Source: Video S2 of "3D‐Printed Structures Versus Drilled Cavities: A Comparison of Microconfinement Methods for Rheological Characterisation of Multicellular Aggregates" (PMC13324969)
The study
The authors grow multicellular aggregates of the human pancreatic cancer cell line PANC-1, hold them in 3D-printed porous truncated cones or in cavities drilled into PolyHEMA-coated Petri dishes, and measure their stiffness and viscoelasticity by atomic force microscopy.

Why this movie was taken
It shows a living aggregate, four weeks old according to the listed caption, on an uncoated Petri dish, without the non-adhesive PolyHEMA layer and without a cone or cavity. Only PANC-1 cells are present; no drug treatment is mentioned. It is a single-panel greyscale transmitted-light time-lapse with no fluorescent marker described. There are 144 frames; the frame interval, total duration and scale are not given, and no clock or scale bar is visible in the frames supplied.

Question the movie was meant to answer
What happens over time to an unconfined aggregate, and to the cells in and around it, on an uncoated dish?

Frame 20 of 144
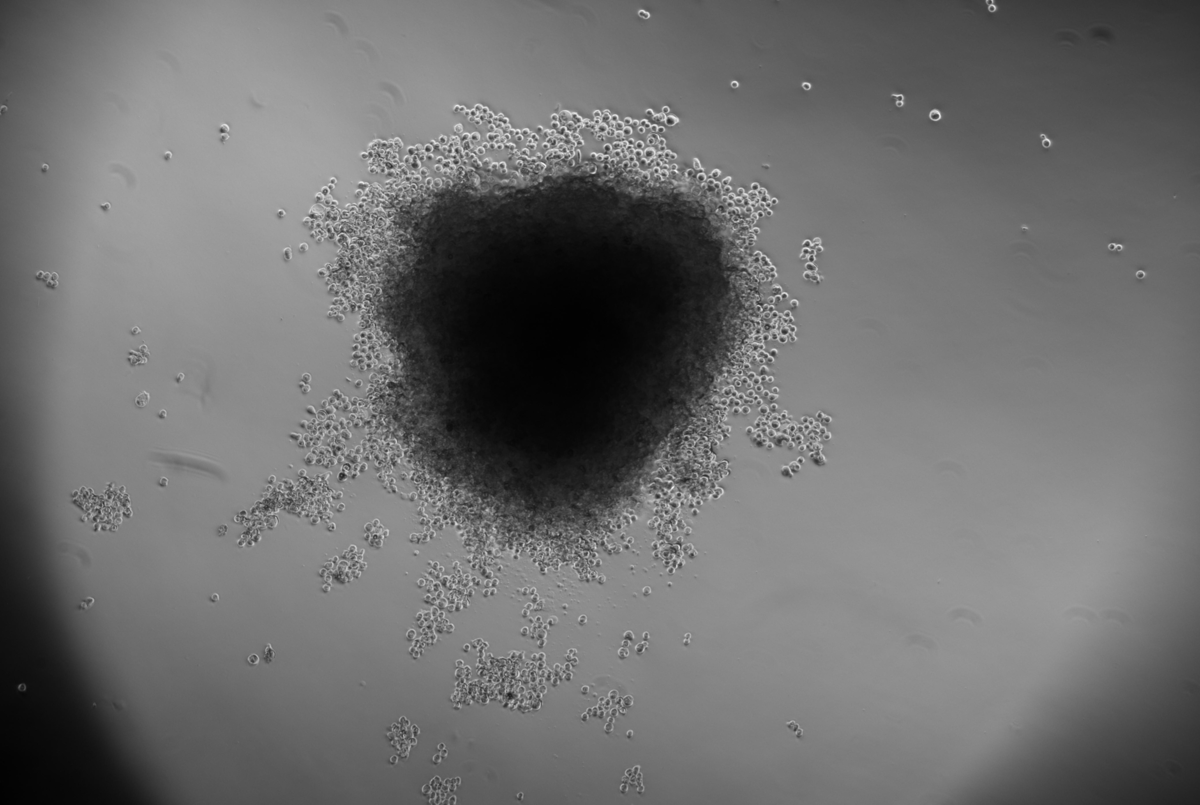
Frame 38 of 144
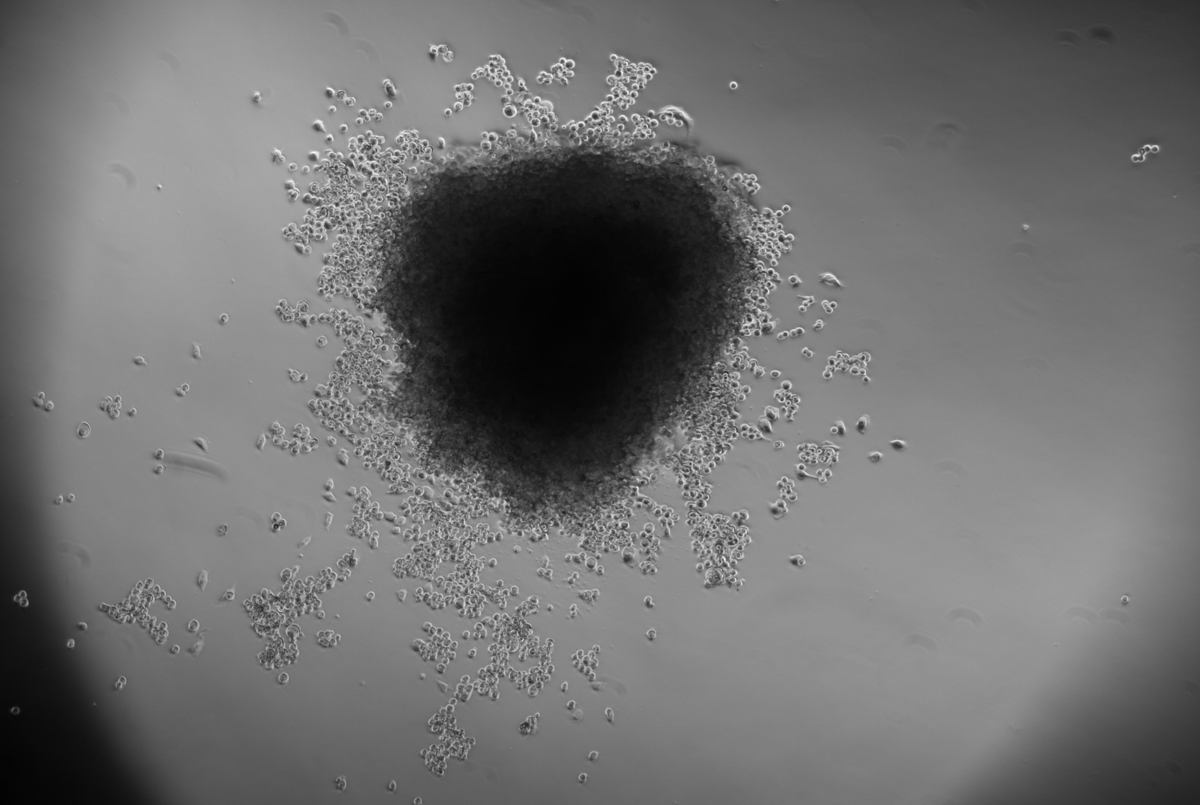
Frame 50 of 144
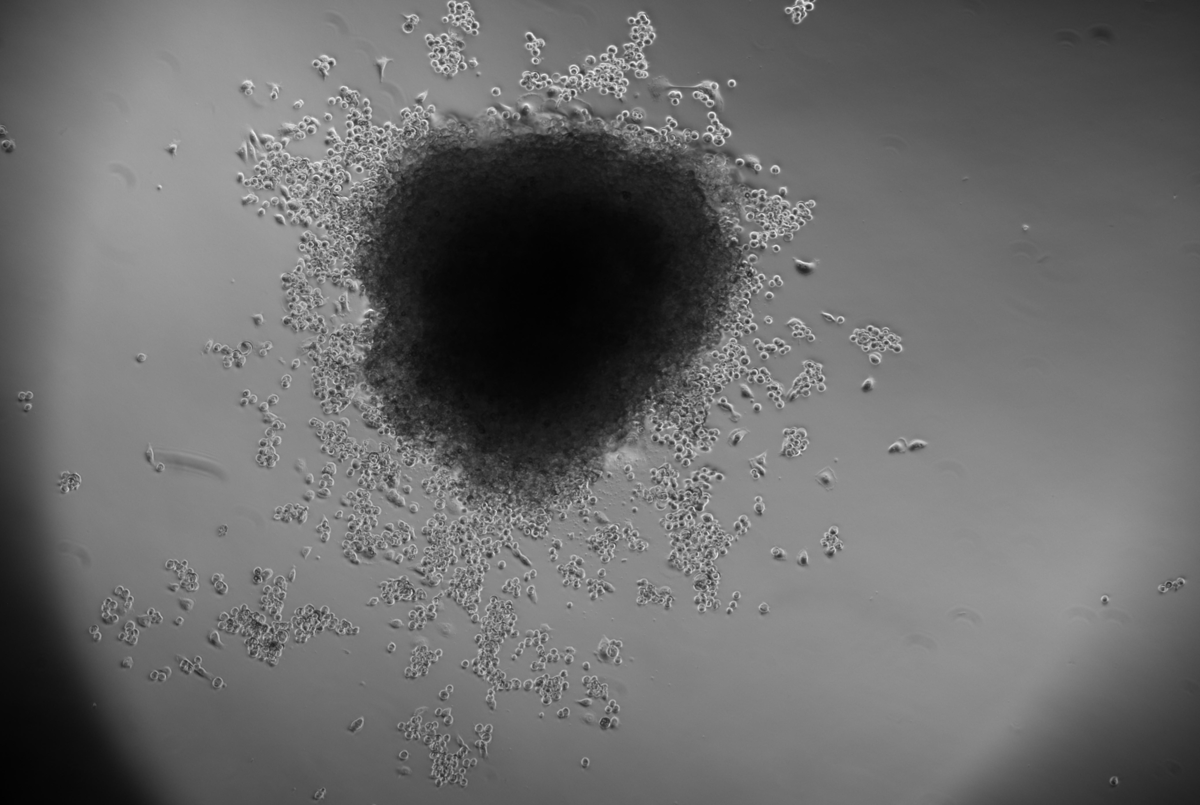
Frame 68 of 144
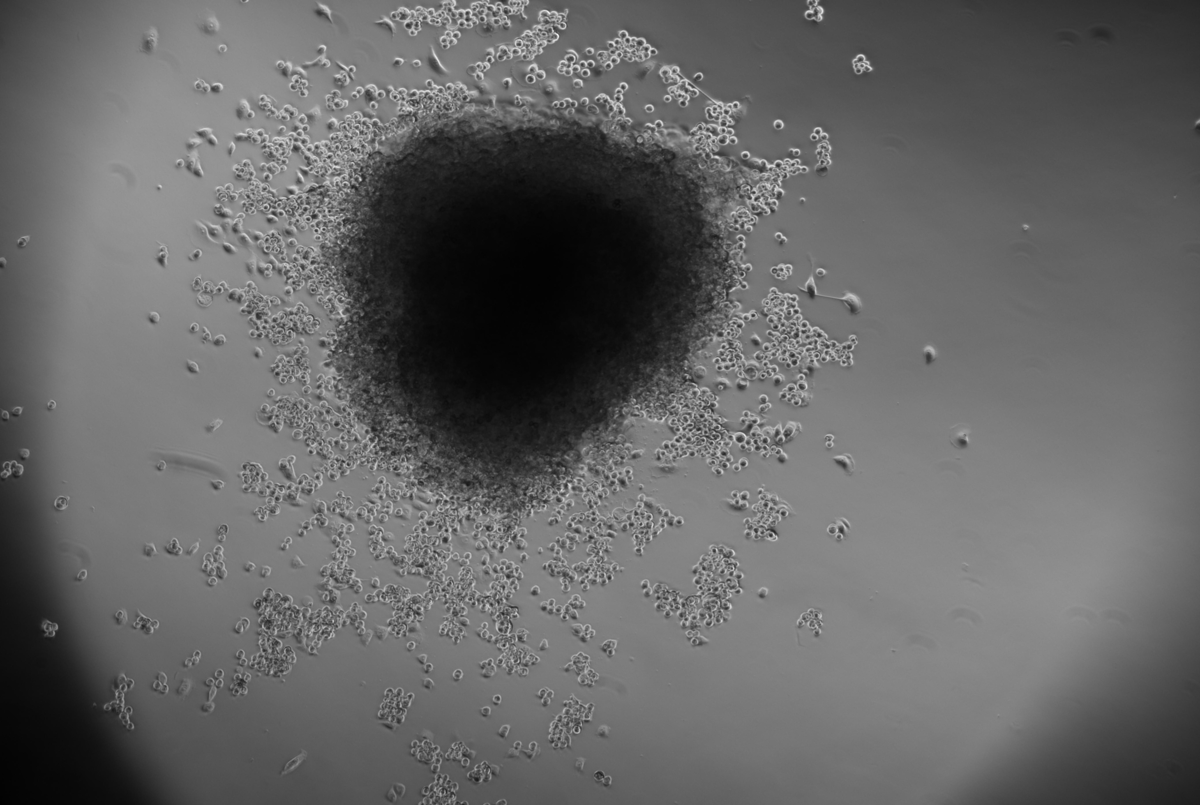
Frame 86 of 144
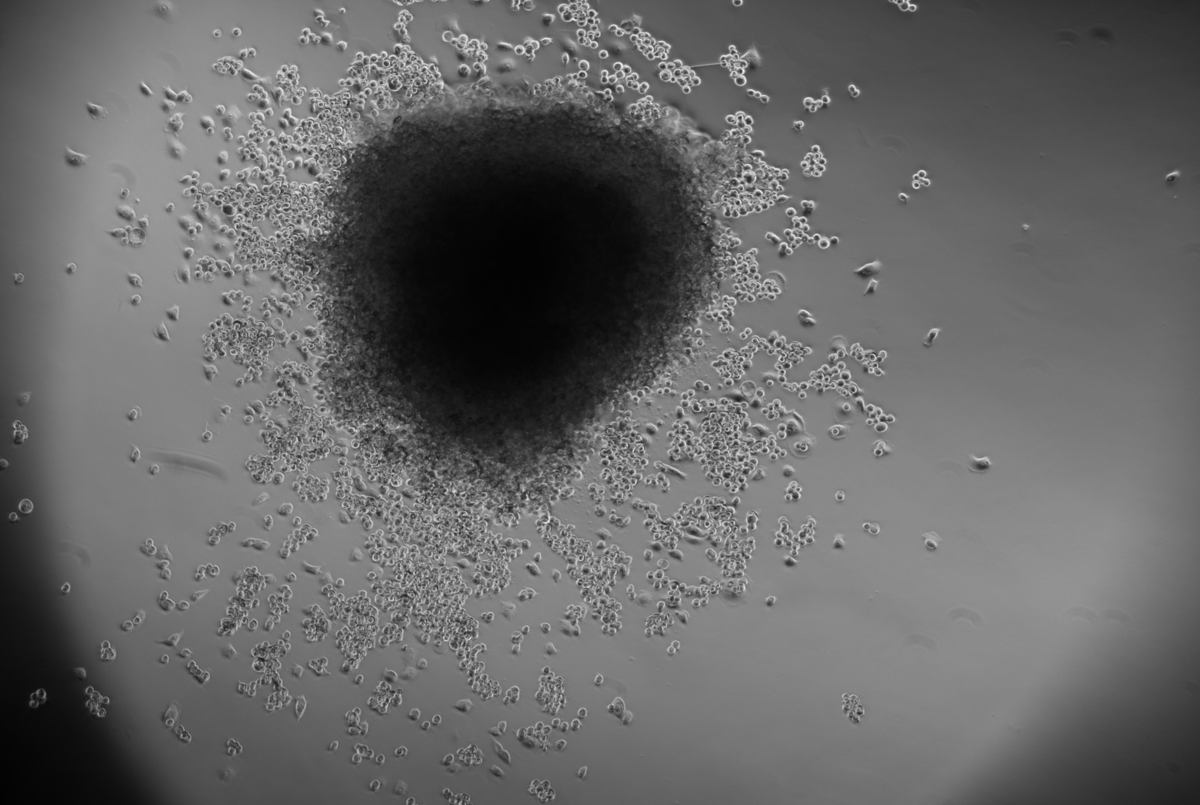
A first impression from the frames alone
The core creeps up and left while freely drifting cells travel downward. In the sampled frames the core holds its place from about frame 17 to 33, then creeps up and left. Marks fixed to the dish stay put. Over frames 37-50 a small cluster beyond the right flank, apparently the same one, travels steadily downward, as the early lower-left rafts did. If a downhill slope or a simple shared current carried everything, core and cluster should move the same way. Opposed motion makes net traction by attached cells at the core's base or upper-left margin more likely. Recirculating flow, or a reaction to lower cells loosening, remains possible.

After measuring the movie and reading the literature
Tumour ball creeps opposite to one drifting cluster
In one movie, the dense core of a ball of pancreatic cancer cells slides up and left by about a fifth of its width while one loose cluster drifts down past it; the cause of the core's motion was not tested.

The tests that could show the cause, namely traction, adhesion or myosin block, and tracer beads, do not exist for this movie. The one test of mechanism possible here, whether halo motion leads the core, came out weak (r=0.36 vertically, -0.08 horizontally). What follows is firm on movement and tentative on cause.

On bare plastic, this old PANC-1 aggregate sheds cells into a ragged halo, and its dense core moves. From frame 37 to 86 its centroid shifts 52 px left and 37 px up, about a fifth of its width; its surface texture shifts 43 and 29 px, measured by a method that recovers injected shifts. It is chiefly translation, with some shape change. The first reader's timing needs correction: the core is already rising after frame 25, first drifting right, later left and briefly down, then resting in 86-108 and creeping up again.

The reader's fixed marks were a poor reference, since several occupy the same pixels in the other movie and belong to the optics. Specks unique to this movie hold within about half a pixel, so the stage did not drift.

One loose cluster, followed every frame, falls about 445 px in frames 37-50 and halts twice. It is the only loose object a strict linker could follow (1 of 1 down; none in shuffled frames). Early rafts seem to move down by eye but were not tracked. A single slide or current carrying both core and cluster is excluded; three-dimensional flow is not.

Attached cells are the likeliest movers, at about even odds for an uneven pull. Upper halo cells move up, left ones left, and cells against the lower-right rim travel with the core. Against this, much of the halo spreads outward anyway, upper rim cells keep going up while the core rests, creep resumes after the halo has closed, and the core heads for the sparser side. Pushing or release from below fits as well as pulling from above. The reader's 'more likely net traction' is reasonable; its placement at the base or upper-left margin is not shown.

The single other movie does not repeat the sustained creep (0 of 1), but its core also shifts, about 24 px down and 12 back, before settling. Age cannot be tested.

The source paper describes adhesion, dissociation and spreading and does not mention core displacement. The nearest paper opened measures adhesion and spreading of PANC-1 spheres. What is left is one measured example of a familiar idea, of modest interest.

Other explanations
1) Push or release from the thicker lower carpet: about 23%. For: core goes away from the denser side; brief fast phase at frames 26-27. Against: 12 or more frames of sustained leftward motion in 37-50. Also an attached-cell mechanism and not separated from pulling.
2) Three-dimensional convection, or tilt, acting differently on a tall core and on one bottom-hugging cluster hundreds of px away: about 17%. For: with only one tracked cluster the flow field is unknown. Against: core changes lateral direction, pauses and restarts within an attached carpet. What the opposed motion excludes is one uniform slide or current carrying both.
3) Rocking, rolling, flattening or uneven growth as the main cause: about 8%. For: texture moves 10-25% less than the centroid; early settling in the other movie. Against: texture and centroid agree in direction, rotations are small and change sign.
4) Stage drift: excluded for 37-86. About 2% is left for other causes.

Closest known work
Nearest opened: PMC10690954 (passages). PANC-1 and other pancreatic spheres moved from low-attachment to normal plates, imaged 60 h with a 4x objective; adhesion and radial spreading measured as areas. Same line, transfer and spreading; the passages read do not report core translation or loose-cluster drift. What remains new is one measured core displacement opposite to one loose cluster.
PMC5691206 (opened, passages): aggregates spreading as a film on fibronectin; no core translation in the passages read. PMC8786814 (opened, passages): monolayer theory in which centre-of-mass motion needs a traction gradient and is zero on a uniform substrate; same force-imbalance idea, no 3-D core. PMC12442610, PMC13248798 and PMC5940803 were seen as abstracts only. 'Running spheroids' are recalled from memory; the search did not find that paper, so it is only a lead.

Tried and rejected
Curved marks and streak as dish reference: shared by both movies, so optical. Template chaining of early rafts: lost within one frame. Automatic counting of loose objects: found only the known cluster in the main movie, so a general downward drift was NOT established; in the other movie 4 tracks went down and 9 up, a mixture that probably includes crawling cells and a likely mislink at 53 px/frame. Halo-leads-core correlations: weak. The stronger halo asymmetry value (r=-0.42) has the sign of motion away from the denser side, but shares a slow trend and is not evidence of cause. My first wording that the other core simply stays put was too strong and has been narrowed. Blob tracks of crawling cells were leads only.

